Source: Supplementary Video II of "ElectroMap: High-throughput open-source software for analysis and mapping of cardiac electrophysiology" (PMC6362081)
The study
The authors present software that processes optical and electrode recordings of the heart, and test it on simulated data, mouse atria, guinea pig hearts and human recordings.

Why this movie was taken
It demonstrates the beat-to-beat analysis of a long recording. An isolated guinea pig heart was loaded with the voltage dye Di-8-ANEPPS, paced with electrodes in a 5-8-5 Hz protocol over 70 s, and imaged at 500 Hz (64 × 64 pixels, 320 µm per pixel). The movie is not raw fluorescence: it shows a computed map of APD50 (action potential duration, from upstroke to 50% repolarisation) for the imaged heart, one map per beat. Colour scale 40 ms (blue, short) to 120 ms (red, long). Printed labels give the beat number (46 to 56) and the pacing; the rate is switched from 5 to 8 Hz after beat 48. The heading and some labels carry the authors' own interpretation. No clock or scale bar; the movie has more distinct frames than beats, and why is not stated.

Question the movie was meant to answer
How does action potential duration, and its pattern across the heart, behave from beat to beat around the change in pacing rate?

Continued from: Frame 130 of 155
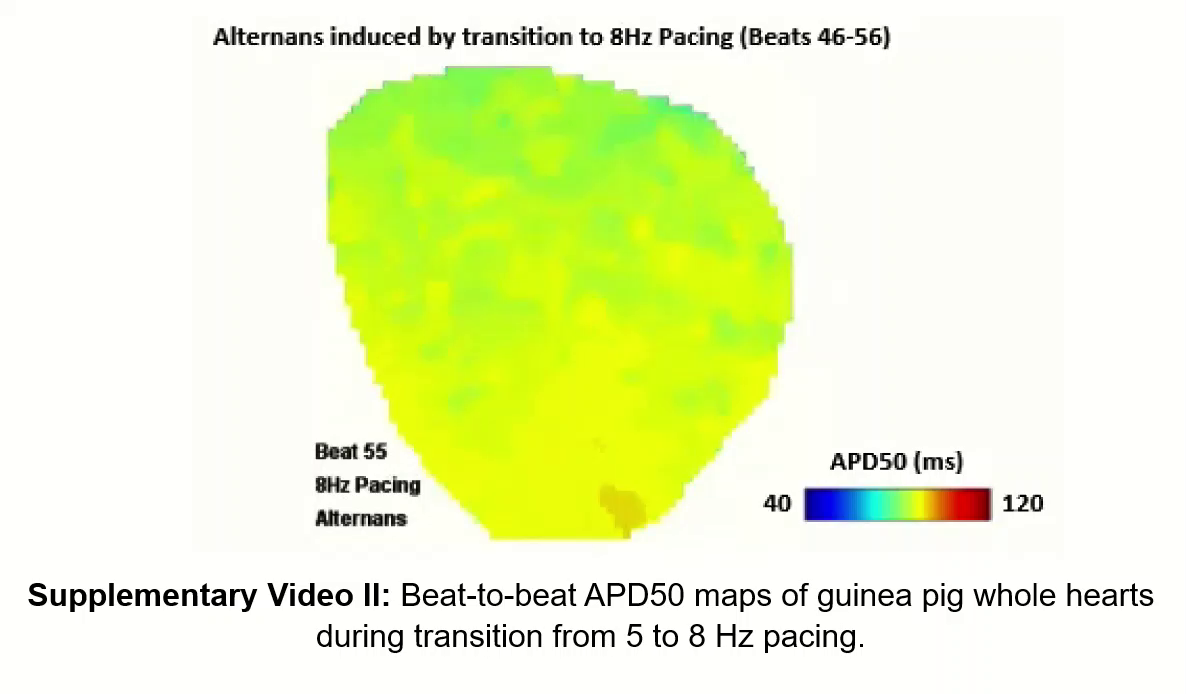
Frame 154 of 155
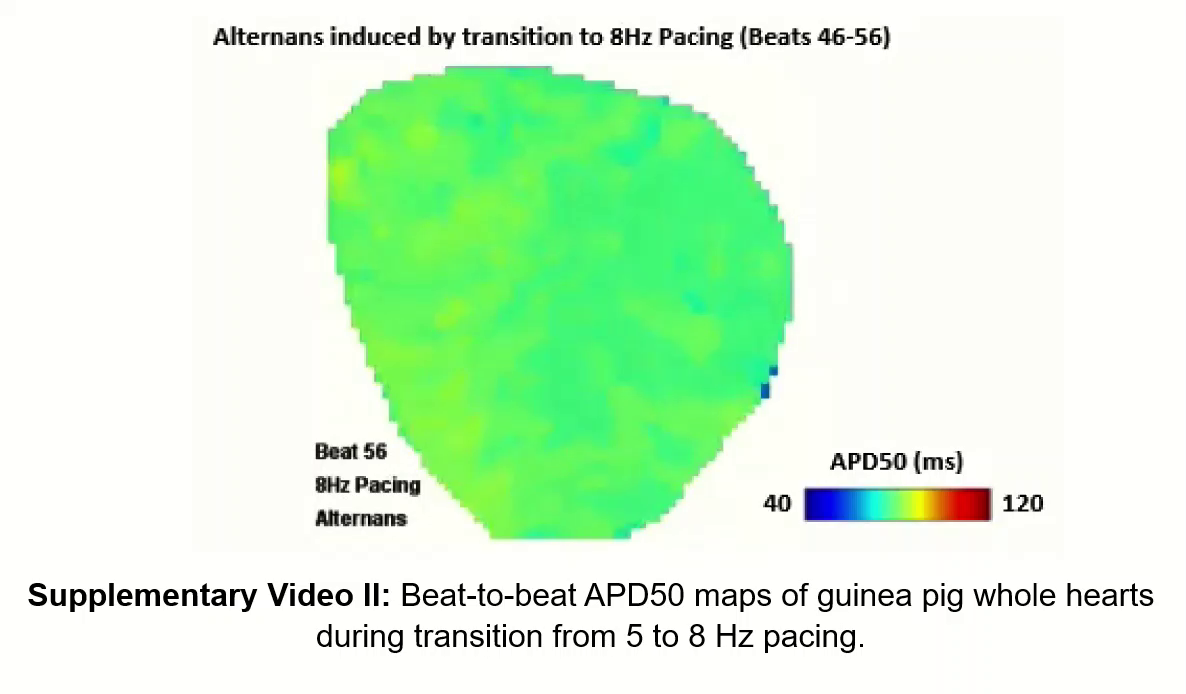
The ventricle shortens in step for a fourth time at 8 Hz, so alternans is fading but still present when the movie ends. The median APD50 falls from about 86–87 to about 78 ms at beat 56 (most of the surface 75–81), close to my forecast. The swing is now about 8 ms, down from 10.

Short beats have kept lengthening (about 61, 72, 77, 78 ms) as the preceding rest rose (about 17, 29, 35, 38 ms), and long beats fall on the same line (48, 53 and 64 ms gave about 86, 90 and 96). All seven fast beats lie within about 1 ms of one restitution curve, with a slope near 0.7 where rest and duration would balance at about 82 ms. A slope below one explains fading on its own, so these beats give no separate sign of calcium-driven alternans, although calcium release may help shape the curve.

The outer flank again repolarises slightly earliest and the narrow end loses most of its delay. No sizeable region lengthens while the rest shortens, so the alternans stays concordant; in guinea pig hearts driven faster, the discordant form steepens repolarisation gradients and leads to block and re-entry [PMC5787134]. The flank's two very short rim pixels return on this short beat, most likely a beat-dependent edge error. Seven fast beats cannot show whether alternans eventually disappears.

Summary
Ventricular myocytes set their action potential duration by the balance between plateau calcium current and repolarising potassium currents, both of which need time to recover between beats. Each map reports one beat's half-repolarisation time, not the spread of activation. At 5 Hz (200 ms cycles; beats 46–48, frames 1–39), the muscle kept a median APD50 of about 101–103 ms, and beat 49 (frames 40–54) was uniformly long at about 108 ms. On the first labelled 8 Hz beat (beat 50, frame 55), APD50 fell to about 61 ms, probably because the impulse arrived before the channels had recovered. Beat 51 (frames 73–82) rebounded to about 96 ms, and the ventricle then alternated in step: about 72, 90, 77, 86 and 78 ms on beats 52–56 (frames 85–154). Successive changes shrank steadily, 46, 34, 24, 17, 13, 10 and 8 ms, over seven fast beats, nominally 0.9 s. One restitution curve with a slope near 0.7 at its balance point fits all seven beats to about 1 ms, so it is enough to explain both the alternation and its damping here.

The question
The movie largely answers it for the beats around the switch. The 8 Hz rate shortens APD50 overall and produces long-short alternation across the imaged surface (frames 55, 73, 85, 103, 115, 130 and 154). The alternation is concordant, since no sizeable region lengthens while the rest shortens, but its size varies by region: smallest at the broad end, larger at the narrow end and outer flank. It fades without disappearing by beat 56. The authors' longer movie of the protocol (Video I) shows the same beats and what follows: a small long-short swing keeps its phase, about 4 ms at beats 57–70 and 2 ms by beats 250–300, while mean APD50 drifts down to about 77 ms. That longer record shows no consistent alternation at 5 Hz. The cause is not shown, because calcium was not measured. The exact switch is also uncertain: the background places it after beat 48, but beat 49 is long and labelled 5 Hz.

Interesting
1. The early alternans damps as a restitution slope of about 0.7 predicts (maximum slopes of about 0.5–0.7 were measured on guinea pig epicardium, using APD90 [PMC5774816]), yet that slope should have erased it within roughly ten more beats, whereas Video I keeps a few milliseconds to the end of 8 Hz pacing. Alternating calcium release may sustain it; calcium handling does shift the alternans threshold in guinea pig heart [PMC5787134]. Measurement is a rival: 8 Hz gives 62.5 samples per cycle at 500 Hz, so alternate beats are sampled half a step apart, which could mimic a swing of up to about 2 ms. Confidence is low. Voltage and calcium imaging at a higher frame rate or a whole-sample cycle, with ryanodine to suppress calcium cycling, would test it.

2. At 8 Hz the narrow end, presumably the apex, repolarised late mainly on long beats, and the broad end swung least. This could reflect regional recovery kinetics or calcium handling. I am fairly sure of the pattern, which continues in Video I, less of its cause. Repeat it in more hearts, move the pacing site, suppress motion and block IKs.

3. Beat 49 was unusually long and uniform just before the first short beat, although its preceding rest was barely longer than usual. A real lengthening would deepen the following shortening, but an error from the next upstroke or the analysis window is at least as likely. Raw optical traces with stimulus times, checked against microelectrode recordings, would decide.

